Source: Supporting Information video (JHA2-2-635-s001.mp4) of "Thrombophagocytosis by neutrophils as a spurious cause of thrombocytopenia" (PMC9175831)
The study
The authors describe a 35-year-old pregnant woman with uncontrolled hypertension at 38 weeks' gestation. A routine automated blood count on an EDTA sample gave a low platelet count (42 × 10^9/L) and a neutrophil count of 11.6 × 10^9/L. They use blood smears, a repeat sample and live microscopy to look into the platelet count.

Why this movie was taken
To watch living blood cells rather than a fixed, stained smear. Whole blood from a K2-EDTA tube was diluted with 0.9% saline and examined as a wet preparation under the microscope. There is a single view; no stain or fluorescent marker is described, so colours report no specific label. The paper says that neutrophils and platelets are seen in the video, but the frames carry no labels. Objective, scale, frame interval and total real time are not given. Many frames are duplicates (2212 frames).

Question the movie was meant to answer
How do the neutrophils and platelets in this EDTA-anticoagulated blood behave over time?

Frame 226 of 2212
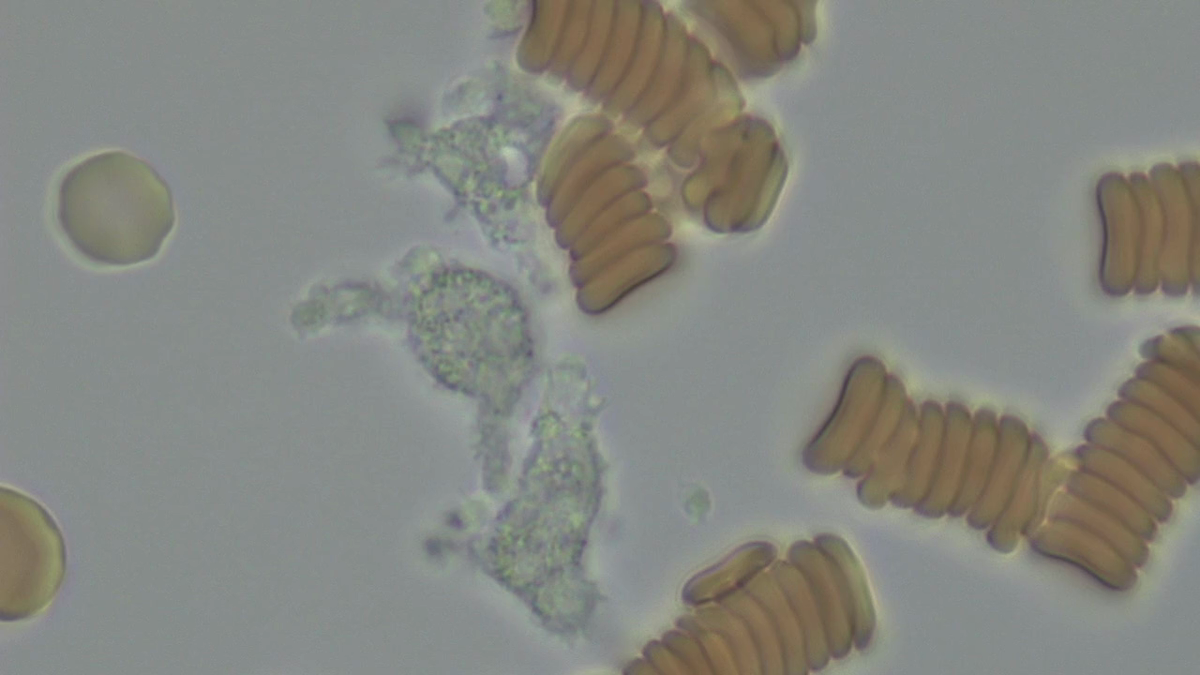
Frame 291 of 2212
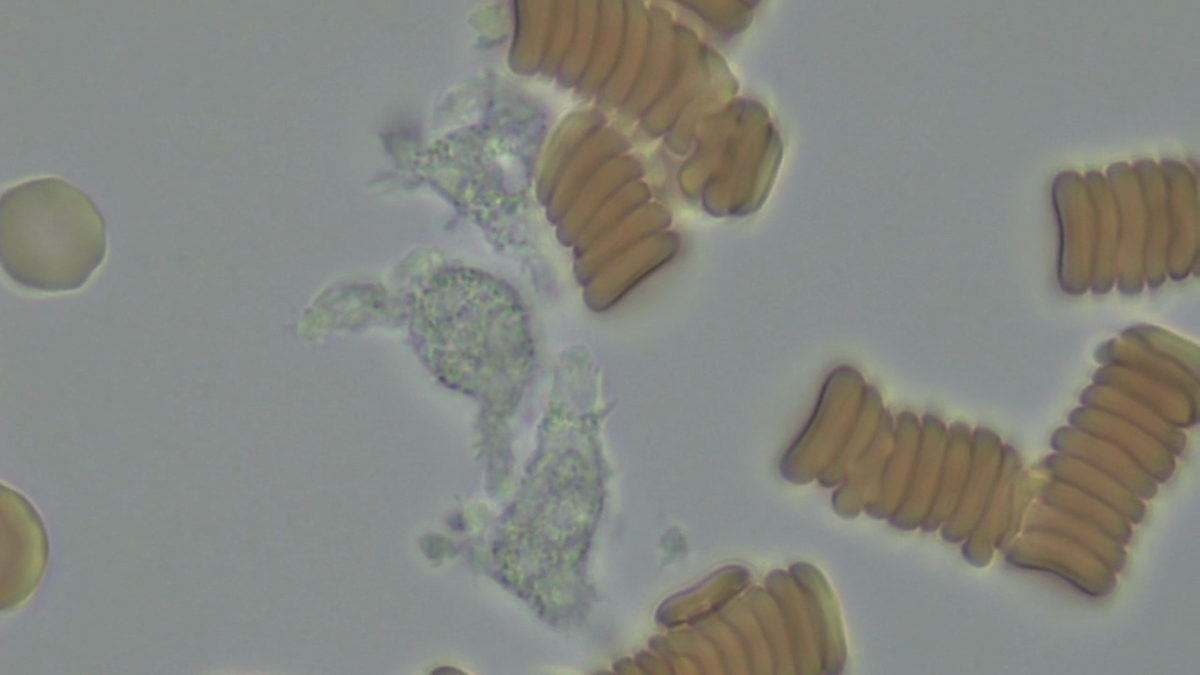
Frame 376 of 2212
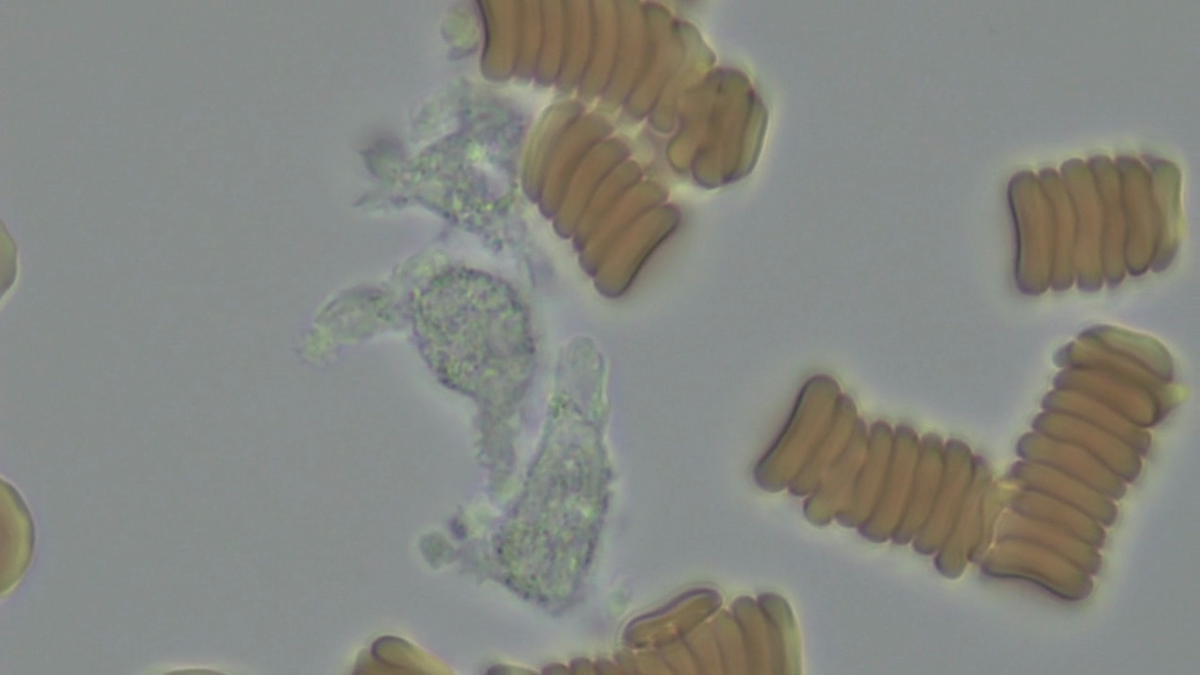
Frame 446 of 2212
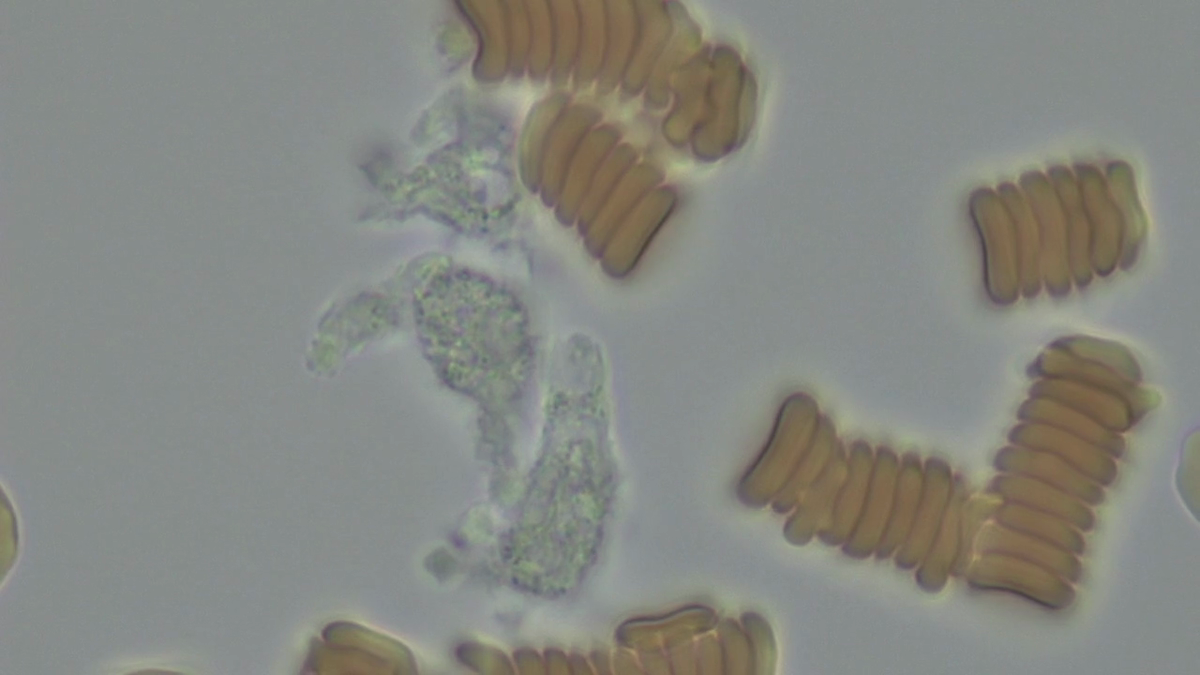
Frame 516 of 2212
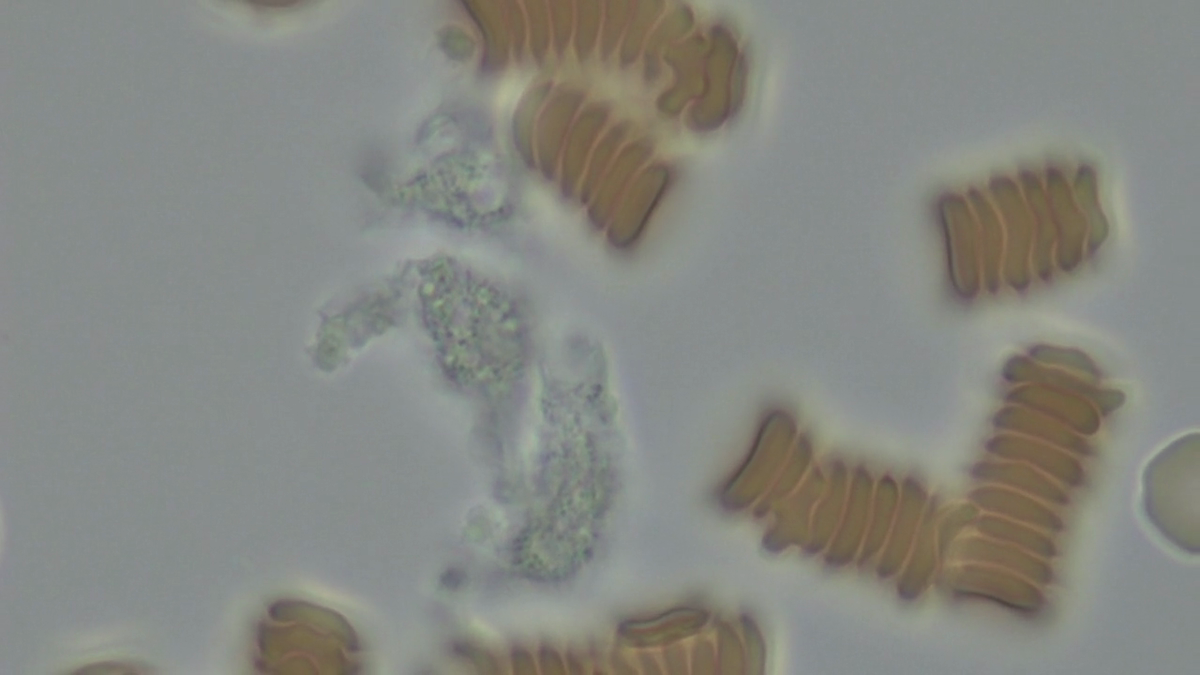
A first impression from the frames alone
Attached small bodies cluster at the rear of the moving neutrophil and are not seen on its leading lobe. Seen: while the cell extends its lobe and draws up its rear (376-1496), the distinct small bodies lie at its rear and rear flank and none is clearly resolved on the lobe. They follow the rear forward by 1496 and shift back with it by 2211. Known from other work: moving neutrophils concentrate PSGL-1 at the uropod, where activated platelets can bind. Inference: attachment may be polarised, either by receptor sorting or by rearward surface flow, rather than a random ring as in a classic satellitism smear. This side is also partly sheltered from the flow, so retention in the lee is a competing explanation.

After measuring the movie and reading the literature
Stuck bodies trail one cell, not a rule
Small platelet-like bodies stay stuck to the back and lower side of one white blood cell as it pulls itself in, but only some of them move in step with it, they also lie partly downstream of the flow, and two neighbouring cells hold such bodies on their extended arms, so the film does not show that platelets gather at the rear.

The tests that would settle polarity came out against it or could not be run. Of the two neighbouring cells, neither repeats a rear-only pattern. Rear and downstream side overlap on the lower cell, and labels, blocking and flow reversal are not available.

What is seen is modest but real. In one cell of three, three to five small bodies lie at the lower-left and lower edge through most of the movie. One drifts in out of focus around frame 705 and is then held. That body keeps step with the rear, up about 70 pixels and back about 20, with vertical offset varying by 2.3 pixels. A second also follows closely, a third loosely, a fourth weakly, and a fifth does not follow at all. Texture in the front half of the cell moves in step with the rear as well, so much of the match is movement of the whole cell body. Red-cell patches beside it sweep past, so the bodies are attached, not carried along. This is adhesion, not sorting.

Body angles lie between straight downstream and the pole opposite the lobe. Red cells move left throughout. Shelter from flow may therefore contribute. One free body swept beneath the rear without being held.

The lobe is not known to be bare. Its tip has an oval outline inside a sleeve, a granular neck forms later, and round inclusions lie at its base afterwards. It may be a cup closing on a body. Against this, a line plot over time shows the tip advancing and follows no object into the cell, and focus is poor at frames 460-800. I give it about one in three.

The rear is not passive: a process reaches toward one body at frame 377 and a clear sheet surrounds it at 757-937. Both neighbours hold a body at the tip of an arm, and the upper one has another on its upstream side. Their leading ends are not independently known, which limits this comparison.

The authors describe pseudopods forming around satellite platelets, then engulfment; their only figure shows fixed vacuolated cells. They do not mention position on the cell. Binding of platelets at a neutrophil's PSGL-1-rich rear has been suggested elsewhere, and PSGL-1 accumulates there. That the bodies are platelets, and why they stick, is untested here. What remains as new is a position on one cell that this movie cannot establish, so I score it low.

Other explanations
1. Uropod receptor sorting or rearward surface flow: about 7%. For: C and E move with the cell; PSGL-1 accumulates in the neutrophil uropod. Against: B does not follow the rear; front texture moves with the rear too, so following is not specific; no body was seen carried from front to rear; 2 of 2 neighbours hold bodies at protrusion tips. Receptor labels: cannot be tested here.

2. Flow shelter or delivery as main cause: about 15%. For: leftward flow throughout; body angles 190-270 deg start near straight downstream; many neighbour bodies are also on the left. Against: C sits near 260-270 deg, beside the lee and not in it; one body on the upper cell is upstream. Rear and lee overlap on the lower cell, so this cannot be separated without flow reversal.

3. Chance on one cell with 3-5 bodies: about 5% as sole cause, and not excluded.

4. Bodies are fragments or blebs of the white cells: about 2%. Against: C drifts in from outside (1 event) and a free body of similar size is present.

5. Artefact: about 1% for attachment. No identical consecutive kept frames. Focus shift does affect the lobe and about frames 460-800.

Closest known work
Nearest: PMC9175831 (source, opened). Same movie and same attachment and engulfment; what is left is only the position on the cell, which is not established.

PMC12067165 (opened): platelets swallowed in EDTA blood, 161 of 200 neutrophils; adherence then phagocytosis; fixed smears, no polarity.

PMC13691258 (opened): the same in one patient, rare satellitism; fixed smears.

PMC11958819 (passages): satellitism with phagocytosis in influenza; no polarity in the passages read.

PMC2671458 (passages): PSGL-1 and flotillins accumulate in the neutrophil uropod; no EDTA satellitism in the passages read.

PMC5116072 (passages): suggests as possible that platelets use the PSGL-1-rich uropod to bind neutrophils in inflamed lung; same idea, different setting.

PMC3174955 (passages): bacteria attach to the neutrophil uropod and are suggested to enter there; different cargo.

PMC2772164 and PMC4280847: could not be opened, so not used.

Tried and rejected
Automated cell masks broke up and leaked, so angles use hand-read centres and bodies. The first tracking script printed nothing and was rerun. A later script stopped part-way and was finished. The free body's automatic track failed after about frame 289 (score down to 0.54); its passage is visual. My first reading, that bodies as a group follow the rear, was withdrawn: B does not, and front texture correlates too. My first reading that the lobe is probably a phagocytic cup was lowered from 60% to 35% after the kymograph.

